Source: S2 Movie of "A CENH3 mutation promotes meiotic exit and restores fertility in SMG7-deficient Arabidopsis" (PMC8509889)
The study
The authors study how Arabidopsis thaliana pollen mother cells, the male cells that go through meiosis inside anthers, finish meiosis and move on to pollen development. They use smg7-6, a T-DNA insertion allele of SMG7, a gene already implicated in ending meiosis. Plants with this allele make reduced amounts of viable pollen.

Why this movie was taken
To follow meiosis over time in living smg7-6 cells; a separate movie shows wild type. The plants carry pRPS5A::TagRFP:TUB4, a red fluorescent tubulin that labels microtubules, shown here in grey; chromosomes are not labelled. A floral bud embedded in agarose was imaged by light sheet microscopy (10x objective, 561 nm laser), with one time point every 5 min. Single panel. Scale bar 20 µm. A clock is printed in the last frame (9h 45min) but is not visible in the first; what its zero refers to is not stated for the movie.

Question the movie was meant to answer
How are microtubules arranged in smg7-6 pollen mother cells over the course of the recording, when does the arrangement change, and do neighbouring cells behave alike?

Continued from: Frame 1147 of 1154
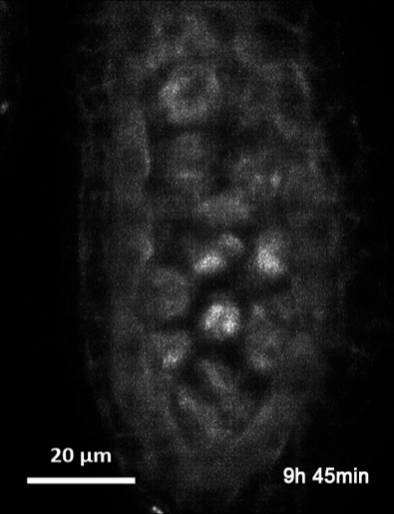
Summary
SMG7 helps pollen mother cells stop after two divisions. In other work it draws TDM1 into P-bodies, which inhibits translation (PMC13284301), and TDM1 also binds the APC/C (PMC4752240), so CDK activity probably falls and stays low. Here smg7-6 cells passed through both meiotic divisions in the normal order, then cycled on. Perinuclear TagRFP:TUB4 rings, probably late prophase I, became meiosis I spindles by about 20 min, began lengthening at about 1h and became broad interzonal arrays by 1h 10min. Paired meiosis II spindles formed by about 2h 10min, stretched around 2h 50min, and gave way to diffuse arrays by 3h 10min. Up to here they resemble the wild-type recording, whose cells then stay diffuse for about three hours before tetrad rings appear. The mutant instead built a third set of spindles from about 3h 50min, often several per undivided-looking cell, which dispersed between about 4h 40min and 5h 25min. After a pause of about 2.5–3.5 h, a fourth set probably formed, possibly from 7h 10min in the topmost cell, by 8h 20min in upper cells and from about 9h in middle cells. By 9h 45min most arrays were diffuse again. Microtubules thus repeatedly left the spindle state without reaching lasting exit.

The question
The movie answers the question partly. Arrangement and timing are clear through the third round: rings (frame 4), meiosis I spindles (121–202), telophase I arrays (229), meiosis II (355–418), extra spindles (553–607) and dispersal (652–688). The fourth round (958–1093) is probable, because the mesh-to-spindle sequence recurs, but dim signal and tissue drift make it less secure; the paper's recording of later smg7-6 cycles shows repeated rounds too. Neighbours behave alike at first, usually within about 10–20 min, but diverge later: third-round exit spread over about 40 min from the topmost to the middle cells, and in the fourth, upper cells exited while middle cells entered. Without labelled chromosomes or walls, segregation and cytokinesis remain inferred. Missing partitions at third-round entry are not informative, since wild type shows none that early.

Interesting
First, synchrony decayed: entry lag grew from about 15–20 min in round three to about 40–60 min in round four, and neighbours also drift apart in the later-cycle recording. Cytoplasmic channels between meiocytes may close, or independent oscillators may drift apart. The lag is fairly secure, its cause speculative. Photoactivated GFP could test exchange between cells, with callose staining for channel closure.

Second, the spindle-free interval lengthened from about 45–60 min after meiosis II to about 2.5–3.5 h after round three. In the later-cycle recording it grew from about 75 min to roughly 2 h, so lengthening recurs but its size varies. Cyclin may reaccumulate more slowly as stores or transcripts run down, but light stress could contribute. Cyclin or CDK reporters and lower-dose imaging would separate these.

Third, third-round spindles held for roughly 75–100 min, about twice as long as the 40–50 min of meiosis II, then dispersed without uniform stretching. A spindle checkpoint may delay cells whose single chromatids cannot attach in pairs, with exit finally coming by slippage. I am fairly sure of the longer hold, not of the mechanism. Imaging labelled chromosomes with checkpoint reporters, and removing the checkpoint genetically, would test it.

